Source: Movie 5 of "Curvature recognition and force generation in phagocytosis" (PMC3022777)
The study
The authors feed living Dictyostelium discoideum cells with living budded yeast (a Saccharomyces cerevisiae mutant; mother cell and bud joined by a concave neck) and film how actin and associated proteins behave as the cell deals with a particle of this shape.

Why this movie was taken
It is part of the measurement of actin turnover by fluorescence recovery after photobleaching (FRAP). The cell expresses GFP-actin, shown in greyscale (brighter means more GFP-actin; the label itself does not separate filaments from free subunits). A laser bleached a circular region 6 µm across, with two separate pulses during the recording; signal returning there reports unbleached actin moving in or being incorporated. Brightfield images are interspersed among the fluorescence frames to show where the yeast is. Cells lie under a thin agarose sheet; confocal, 60× objective, with a wide pinhole for large depth of focus. Frame interval 1 s; no clock is printed. Scale bar 10 µm.

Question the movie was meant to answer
Does GFP-actin fluorescence return after bleaching near the particle, and if so where and how fast after each pulse?

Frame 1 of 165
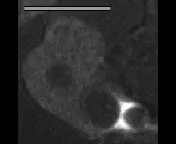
A Dictyostelium cell is engulfing a budded yeast and has concentrated its actin at the neck between mother and bud. The two yeast bodies show as dark, unlabelled spheres, about 4 µm and 2.5–3 µm across. The mother sits in a hollow of the phagocyte's cytoplasm, while only a faint rim and a thin strip of signal run along the bud, so whether the bud is enclosed is not yet clear.

In phagocytosis generally, receptor signalling at the particle surface drives Arp2/3-nucleated actin assembly, which pushes a membrane cup around the particle. Once the particle is enclosed, that coat normally disassembles. Here actin fills the concave furrow as two intense wedges joined by a band across the neck, as expected of a collar encircling it, since the wide pinhole collects light from much of its depth. Around the mother the signal is near cytoplasmic level, so the coat there is either already dismantled or sparse. The round dark area deeper in the cytoplasm is probably a nucleus or vacuole.

The bright collar could be a stable clamp or a network that is continually rebuilt. Bleaching tests this: fast return would mean actin is exchanging, slow return that filaments persist. No bleaching is apparent yet.

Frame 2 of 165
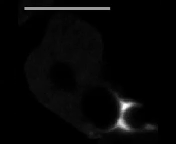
The actin collar still grips the yeast neck, and there is no sign of bleaching: both wedges and the band joining them keep their place and shape. The cytoplasm looks much dimmer, but the background outside the cell darkens with it, so this is a change of display or exposure and not actin leaving the cytoplasm.

With the collar no longer saturated, its actin proves uneven. It is densest in the wedges filling the furrow, especially one of them, and weaker across the neck. That fits a ring seen edge-on, where the light path through actin is longest at its sides, though more assembly on one side is also possible. Thin tails run from the wedges a short way along both yeast bodies, and a fainter strip continues from the collar past one side of the bud to a weak patch beyond it, probably a thin lamella lying alongside. The bud's far side has no clear coat, so dense actin is probably being maintained at the concave neck, with engulfment of the bud still unproven.

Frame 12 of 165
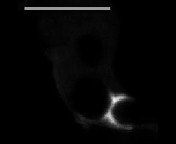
The phagocyte keeps its actin collar on the yeast neck while its cell body crawls away from it. Within about 10 s a pseudopod swells from the flank near the far end of the cell, and cytoplasm flows that way, carrying the round dark organelle about 4 µm and leaving the mother yeast near the trailing end. Late in the interval both yeast bodies and the collar shift together by about 1.5 µm, as if towed, so the collar is probably mechanically attached to particle and cell.

The collar also remodels. Its brighter wedge thins and the two flanks lengthen into a C-shaped cup against the near half of the bud, while the weak patch beyond the bud and the strip leading to it fade. Actin may be polymerising along the bud's convex surface or simply redistributing from the furrow; a slight tilt of the particle could add to the effect. The bud's far side still shows no coat, so closure is unproven. No bleach has occurred.

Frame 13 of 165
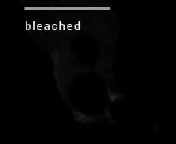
The phagocyte still holds the yeast, but the laser has now destroyed most of the GFP fluorescence in its actin collar, so the first recovery test begins here. The collar's signal collapses in one frame step, while the cytoplasm keeps its level and the cortical patch behind the mother, about 4 µm from the neck, stays visible and looks slightly stronger. The loss is therefore local bleaching and not a display change. Nor need the collar have come apart: bleached actin stays in its filaments, only dark.

What remains is a faint trace of both wedges, stronger in the wedge that was already brighter, with almost nothing across the neck or along the bud. This could be actin that escaped the pulse or the first unbleached subunits being incorporated; one frame cannot separate them. Cell body and mother yeast shift about another 0.5 µm the same way, so the pulse has not visibly halted migration. Unbleached cytoplasmic actin is available next to the collar to replace what was lost.

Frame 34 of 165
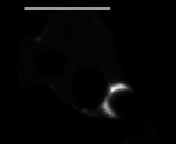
The phagocyte rebuilds its collar within seconds, so the actin at the yeast neck is a dynamic network, not a clamp of long-lived filaments. Both wedges are clearly regaining GFP-actin 4 s after the pulse. The brighter one passes half of its present level at about 6 s and the fainter one at about 8 s, and both then climb more slowly. By 21 s the brighter flank is back at its pre-bleach intensity and the fainter at about three quarters, so the collar as a whole regains roughly four fifths of its signal. The cytoplasm dims meanwhile, so a display change cannot explain the gain. In spontaneous Dictyostelium actin waves, half-recovery takes about 4 s (PMC2851664), so the neck network turns over on a similar scale.

Recovery occurs in place along both flanks, with no front creeping in from one end. That favours unbleached cytoplasmic subunits being polymerised at many sites while bleached filaments disassemble, although net assembly could add signal. The middle of the neck stays weakest, and the contrast between the flanks is greater than before the pulse.

The rims barely advance along the bud and its far side remains uncoated, so turnover here maintains the cup without visibly closing it. Meanwhile a pseudopod spreads from the opposite flank and the dark organelle moves more than 4 µm toward it.

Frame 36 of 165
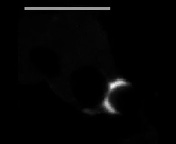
The phagocyte's collar is close to a steady state on its brighter flank, where actin no longer increases, but the dimmer flank is still gaining, by roughly a seventh within this interval. Assembly and disassembly are probably near balance where recovery is complete, while the slower flank catches up through further exchange or net assembly; two seconds is too short to prove a plateau. The neck's middle remains weakest and the rims do not advance round the bud.

The cell body, meanwhile, keeps migrating. In the last step cytoplasm fills the notch beside the dark organelle, where a small cortical actin patch fades as the edge there is lost, and the opposite flank retracts by about 0.5 µm. The organelle follows the advancing side. The collar shifts about 0.4–0.5 µm without losing its grip, consistent with mechanical coupling to the body. So much filling in one nominal second is surprisingly fast, so a pause in recording, perhaps for brightfield, may be hidden here.

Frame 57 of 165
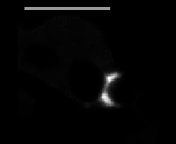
The phagocyte keeps its actin at the yeast neck but draws the cup back toward it, so engulfment of the bud is stalled or slightly reversing. Over 21 s the collar's longer flank shortens by about 0.5 µm, mostly at its outer rim, while the actin on the opposite flank becomes denser in the furrow and nearly matches it. Assembly probably fades along the bud's convex surface and persists at the concave neck, though tilt of the particle could contribute. The two wedges stay the same distance apart, so the collar is not visibly constricting the neck.

The cell changes shape in two stages. For about 6 s the flank below the dark organelle retracts, with a cortical actin patch riding at the retreating corner, as expected of contracting cortex. That flank then fills out again, while from about 14 s the opposite, upper flank withdraws behind an actin-lined edge. Yeast and collar are carried along by about 0.7–0.9 µm. Elsewhere actin is dismantled: the cortical patch behind the mother nearly disappears. No second bleach has occurred.

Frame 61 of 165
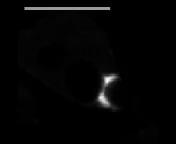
The phagocyte appears to be stalled with the mother yeast inside and the outer half of the bud still exposed. The brightfield view captured during this interval shows the bud projecting beyond the visible cytoplasm, with dense actin only on its neck-side half; a very thin lamella over the rest cannot be excluded. A contour beyond the bud coincides with a faint GFP-actin process that runs in from a neighbouring cell, so the weak patch noted there earlier need not be this cell's actin.

The collar changes little and does not close. The band across the neck dims by only about a tenth without becoming thinner, one flank's dense actin is a little more compact in the furrow, and a faint tail extends from its rim. Modest local turnover could do this, as could a slight tilt of the ring. The wedges' spacing barely changes, giving no clear sign of constriction.

The dark organelle reverses, moving about 1.2 µm toward the mother, while yeast and collar shift about 0.3 µm into the cell. Cytoplasmic flow or cortical contraction probably moves the organelle.

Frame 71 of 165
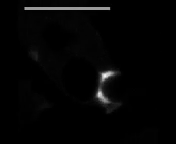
The phagocyte now pushes a small actin-containing protrusion from one rim of its cup, the first clear outgrowth beside the bud since the earlier withdrawal. From a faint tail, it broadens over about 8 s into a wedge nearly 2 µm wide, brighter than cytoplasm but far dimmer than the collar. It is probably a thin lamella with fresh actin assembly. One side lies along the bud while the rest splays outward, so it could be a renewed attempt at engulfment or merely a small pseudopod; the bud is not closed in.

The collar persists without constricting: its wedges stay about 2.2 µm apart, though the one beside the protrusion thins along the bud.

Meanwhile the cell changes direction. One flank retracts, and a cortical actin patch appears there about halfway through and moves inward with the edge, probably marking a collapsing pseudopod or contracting cortex. Cytoplasm fills the opposite notch, and the dark organelle moves about 2.5 µm that way. Yeast and collar follow by about 0.5 µm. No second bleach has occurred.

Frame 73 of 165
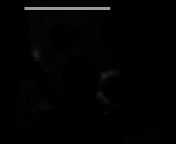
The phagocyte has just taken its second bleaching pulse at the yeast neck and is already rebuilding the collar. All but about 2% of the collar's GFP-actin signal is lost in one frame step, while the cortical patch on the cell's opposite flank, outside the bleached circle, stays visible, so this is again local bleaching. This time the cytoplasm beside the collar also falls to roughly half, and it was already dimmer than before the first pulse, so fewer fluorescent subunits are at hand for recovery.

One frame later both wedges are faintly but clearly brighter together, without a comparable gain in that patch. The increase points to unbleached subunits entering the network along both flanks, probably by polymerisation, since escaped actin alone would not brighten. The neck's middle stays dark, and the wedges keep their spacing and shape, so the pulse has not visibly disrupted or tightened the collar.

The protrusion beside the bud is bleached too and shows only a trace at its outer corner, so its advance cannot be judged. The cell body keeps moving: the flank bearing the patch retracts by roughly 1 µm and the dark organelle shifts similarly, away from that edge.

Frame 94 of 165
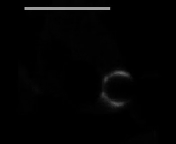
The phagocyte renews its collar only partly but resumes engulfment, so the stall noted earlier was a pause. Within about 4 s of frame 73 both furrow wedges clearly regain GFP-actin, and by 7–10 s they level off at only about a fifth to a quarter of the collar's level before this pulse, against roughly two fifths at the same age after the first pulse. Unbleached subunits are again replacing old ones, but the cytoplasm they come from is dimmer, so the low plateau probably reflects depleted fluorescent actin and not a more stable network.

The assembly zone then moves from the neck onto the bud. Both flanks lengthen, one by more than 1 µm, beginning within the first 7 s, the other by about 0.5–1 µm. From about 14 s actin accumulates along the bud's sides until it outshines the wedges, lifting the total to a little over two fifths. This late brightening is therefore probably net polymerisation behind an advancing cup, not only exchange. Sliding or tilt fits poorly, because the neck barely moves and both sides advance.

The splayed protrusion regains signal and stays beside the bud for about 12 s, then merges with cytoplasm that spreads along that flank. Both rims now pass the bud's widest part, but its far end shows no dense coat, so closure remains unproven. Meanwhile the cortical patch on the retracting flank is lost.

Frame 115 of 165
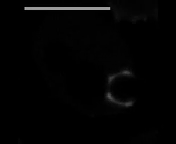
The phagocyte rebuilds actin in the furrow and advances the lagging side of its cup, without closing it. Over the first 7–14 s GFP-actin thickens again in both wedges, most strongly in the one that was fainter, while it thins along the bud. That wedge then fades too, and by 21 s actin is densest at the neck and at the two rims, with thin stretches between. Assembly probably shifts between a persistent site at the concave neck and the advancing rims. Exchange of bleached subunits could contribute to the early gain, but not to the later redistribution.

The lagging rim gains roughly 0.4 µm relative to the neck and draws level with the other. The mouth still measures about 3 µm, narrower than the bud's width of nearly 4 µm, so the cup already curves past the bud's equator but leaves its far end open. The wedge spacing barely changes, giving no sign of constriction.

Yeast and collar move about 0.6 µm toward the bud side, with nearby cytoplasm bulging the same way. A neighbouring cell arrives with brighter cytoplasm, consistent with bleaching having depleted this cell's fluorescent actin, though expression may differ.

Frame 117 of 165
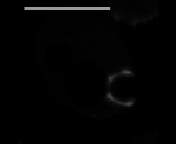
The phagocyte's cup is essentially holding its position, with actin still concentrated at the two furrow wedges and the two rims, and thin stretches along the bud between them. Because this four-site pattern lasts across the interval, it is probably a real division between neck-associated and rim-associated assembly and not a passing fluctuation. The wedge that was brighter dims slightly, continuing its earlier decline, while the rim on the same side keeps its signal and its faint tip may curl a little toward the bud. That shift is at most about 0.2 µm, too small to count as advance. The mouth stays open and the wedges keep their spacing, so neither closure nor constriction is seen.

The cell body remains active. Its far flank withdraws slightly while cytoplasm bulges beside the bud-side edge, consistent with flow toward the particle. The neighbouring cell pushes its irregular, actin-rich margin forward by about 0.4 µm, probably by polymerisation at its own leading edge.

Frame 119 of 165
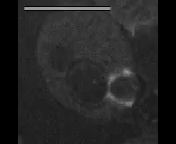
The phagocyte holds its open cup around the bud with no measurable advance. Dense actin stays at the two neck wedges and two rims, and their spacing and the open mouth are unchanged. The brightfield view, blended with fluorescence here, shows the mother surrounded by cytoplasm without a dense actin coat. The bud's far end emerges between the rims, which lie past its widest part. A dark crescent beyond may be the bud's refractile edge or a neighbour's margin, so the exact overlap is uncertain, and a thin uncoated lamella cannot be excluded. The apparent brightening of cup and cytoplasm comes with the blended image and is not recovery or assembly.

The neighbouring cell extends a narrow spike by about 1 µm in two steps, first as a small wedge of GFP-actin. It is probably an early filopodium or the pointed tip of a pseudopod, driven by local polymerisation.

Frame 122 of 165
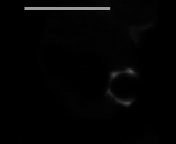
The phagocyte now begins to bend both rims of its cup inward over the bud, a small step toward closure after the hold. A faint tail of GFP-actin curves from each rim toward the other, and the mouth narrows to roughly 2.6 µm but stays open. The denser actin at one rim moves about 0.4 µm outward, mostly after the brightfield view. The neck wedge on that side moves about half as far, while actin at the other rim slips slightly backward, so a small tilt of the particle probably accounts for part of the shift. The curling of both tips is better explained by local polymerisation around the bud's curve. The wedges persist with unchanged spacing.

The neighbouring cell lengthens its protrusion by about 1.3 µm along the phagocyte's flank and widens it into a wedge. It is therefore more likely a pointed pseudopod than the filopodium I suggested. The overall dimming is only the return from blended brightfield to fluorescence, not actin loss.

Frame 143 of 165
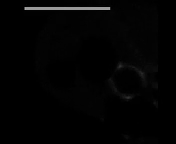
The phagocyte now carries its cup over the bud's far side and comes close to closing it. For about 11 s both rims hold while actin on one flank compacts into a thick rim patch. After that the opposite rim spreads into a thin arc that lengthens by roughly 1 µm and bends over the bud's end, while the first gains perhaps 0.4 µm. The mouth narrows from about 2.6 to 1.4 µm, probably through polymerisation at the rims as actin is dismantled behind them. One neck wedge fades into a more even coat along the bud; the other persists but dims, so the neck site is weakening without constricting.

The whole yeast turns by about 20°, mostly after that hold, with the mother swinging within the cytoplasm. Rotation alone cannot explain the advance, because both rims move farther from their own wedges. Closure is still unproven.

The neighbour's pseudopod spreads along the phagocyte until its margin lies beside the bud, so faint signals beyond the cup may belong to it.

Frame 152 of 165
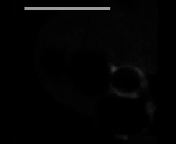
The phagocyte rebuilds actin on one side of the yeast neck while edging its cup closer to closure. The remaining neck wedge thickens and brightens within about 2–3 s and stays bright, before the particle's main turn, so local assembly explains this better than tilt. My statement that the neck site was weakening therefore held only for a time, and the opposite side still lacks a comparable wedge.

Between about 4 and 8 s the mother swings about 1.8 µm through the cytoplasm, turning the yeast by roughly 20° around the nearly stationary bud. The dark organelle moves a similar distance the other way, so internal flow or uneven cortical pulling probably drives the turn. The thick rim's shift matches this rotation and is not clear growth. The thin opposite rim instead stays in place as the bud turns beneath it, covering perhaps 0.7 µm more surface, probably by polymerisation. A mouth of roughly 1.2 µm still lacks dense actin, so closure remains unproven.

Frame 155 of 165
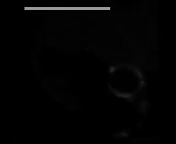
The phagocyte does not close its cup over the bud and partly redistributes its actin back toward the neck. On the flank without a neck wedge, the densest actin shifts about 1 µm away from the rim, mostly in the last second, leaving a faint outer end. The furrow wedge and opposite rim move only about 0.1–0.3 µm, so particle rotation alone explains this poorly; local disassembly at the rim with assembly behind it is likelier. The opposite rim keeps its arc over the bud's end, but the mouth is no narrower and may be slightly wider. The wedge becomes smaller and dimmer relative to the bud coat, so its latest rebuilding was temporary.

Brightfield reveals another large, rounded body, about 5 by 7 µm, lodged in a hollow of the cell beside the bud and mother, probably a second yeast. By the end of the interval the cytoplasm on its inner side has receded by roughly 2 µm and the faint actin patches flanking it have moved up to about 1 µm the same way, so the body is probably being pressed or drawn into the phagocyte. The patches may mark contact with it or attempted uptake, though which cell owns them is unclear.

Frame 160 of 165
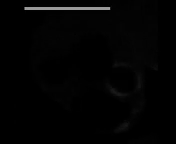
The phagocyte swings the yeast round again as the presumed second yeast presses deeper into it, and its first cup still does not close. For about 4 s the cup hardly changes. Then, in the last nominal second, the mother moves roughly 2 µm through the cytoplasm and the neck wedge and flank patch turn by about 25–30° around the bud. In the same step the cytoplasm lining the second body's inner side recedes by nearly 1 µm. The incoming body may therefore displace the mother, although internal flow or uneven cortical pulling could also do so; the dark organelle shifts slightly the opposite way. A hidden pause in recording may exaggerate the speed.

The wedge turns with the particle but also spreads into a dimmer strip along the bud, so neck actin is probably being dismantled or redistributed. Most of the flank patch's shift fits rotation. The opposite rim keeps an arc, but the far end still lacks dense actin and the mouth is no clearly narrower.

Around the second body, separate patches spread into a more continuous, faint curved band that moves inward with it. This strengthens the case for attempted uptake there, although the owning cell remains uncertain.

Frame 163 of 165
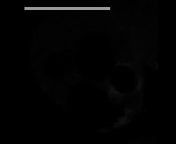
The phagocyte pauses in turning the first yeast and remodels its cup without closing it. Mother and bud keep nearly the same orientation, while the flank patch loses actin at its rim end within about a second. In the last step the remaining patch broadens by nearly 1 µm away from the bud, toward the presumed second yeast. Disassembly along the bud with assembly or redistribution facing outward would explain this, since the bud barely moves. The opposite rim stays put but dims slightly, leaving the dense-actin gap at the bud's far end somewhat wider; a thin, uncoated seal remains possible.

The second body continues inward: the cytoplasm on its inner side gives way by about another 0.5 µm, and the actin band on its outer side follows by about 0.8–1 µm, its thin tail reaching farther round the body. A second cup advancing behind an incoming particle would look like this. Brighter cytoplasm resembling the neighbour's runs beside the bud to this band, so the neighbour may own it, although overlapping cells prevent certainty.

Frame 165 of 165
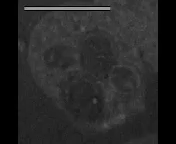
The phagocyte ends the recording with the presumed second yeast lying deep beside the mother and bud, while the first cup is still not visibly closed. In the blended brightfield the second body sits within or beneath the common cell outline, about 4 µm farther in than in the previous brightfield view, with cytoplasm on its inner side and between it and the bud. It therefore appears largely taken in, although overlap with the neighbour leaves both complete enclosure and the owning cell unproven.

The bud is held in place and its coat is almost unchanged over these two steps: actin continues from the neck along one side as a thin arc, but the far end lacks a dense coat. The overall brightening comes from blended brightfield, so it reports neither recovery nor assembly. Along the second body's outer side the actin band moves about another 0.5 µm and its thin tail gives way to a compact spot, probably through local assembly or contraction at that cup's rim.

Overall, GFP-actin returned at the neck within seconds of both pulses, more completely after the first, showing rapid turnover there despite incomplete engulfment.

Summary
The Dictyostelium cell holds a half-engulfed budded yeast with a dense actin collar at the neck, while the mother, already within the cytoplasm, has no dense coat (0 s). It crawls with the particle in tow, and the collar lengthens into a cup over the bud's near half by 11 s. Bleaching at about 12 s darkens the collar, which regains GFP-actin in place within seconds, so its filaments are continually replaced. Engulfment nevertheless stalls or slightly reverses until about 60 s, with no clear sign of neck constriction.

After the second pulse, at about 71 s, signal returns again but less completely. The rims advance, actin concentrates along the bud from about 86 s, and by 93 s both rims are past its widest part. By 142 s they curve over its far end, leaving a gap of about 1.4 µm in the dense coat. The cell then turns the yeast and shifts actin between neck and rim, and closure is never demonstrated. From about 152 s a second body, probably another yeast, moves about 4 µm into the cell mass beside the first, with an actin band on its outer side. Probably the same Arp2/3-driven assembly that extends cups elsewhere acts here, but Arp2/3 was not imaged.

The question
Yes, fluorescence returns after both pulses, at the neck and along the adjoining cup flanks. After the first (frames 13–34), both wedges clearly recover by 4 s. The brighter passes half its 21 s level at about 6 s and the fainter at about 8 s; the collar regains about 42% of its pre-bleach signal by 8 s and 78% by 21 s, then stays near 80–85%. After the second (frames 72–94), recovery is visible within about 1 s and clear by 4–5 s, but levels off by about 8–11 s at only 20–25% of the level before that pulse. It then rises to about 44% by frame 94 as actin builds along the bud, which is probably cup growth. The second pulse also dimmed the adjacent cytoplasm by about half, so the lower plateau probably reflects fewer fluorescent subunits. Simultaneous return along both flanks favours local incorporation over sliding. The speed resembles actin waves in this organism, whose half-recovery is about 4 s (PMC2851664).

The movie answers whether and where clearly, but how fast only partly: depletion of fluorescent actin, clipped dim signals, cup remodelling and possible hidden pauses prevent reliable rates or mobile fractions.

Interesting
1. Actin turns over rapidly while the cup stalls, then assembly moves onto the bud and the rims advance. Progress may depend on where assembly occurs, not just its rate. The sequence is clear, the cause unknown; the second pulse might even have contributed. Compare unbleached cells carrying an Arp2/3 or SCAR reporter.

2. The mother swings about 2 µm through the cytoplasm around 147 and 159 s, while the dark organelle moves oppositely. The second swing coincides with the second body pressing inward, so displacement by that body is possible there, besides cytoplasmic flow or uneven cortical pulling. I am fairly sure of the movement, not the force. Track both particles in 3D, in wild-type and myosin II-null cells.

3. The second body goes in within about 10 s while the budded yeast's cup remains unfinished, perhaps because a smooth convex particle offers no neck at which a cup can stall. The inward movement is clear; complete uptake and the owning cell are not, because cells overlap. Use differently labelled neighbouring cells and a membrane marker, and compare closure times with one or two particles.

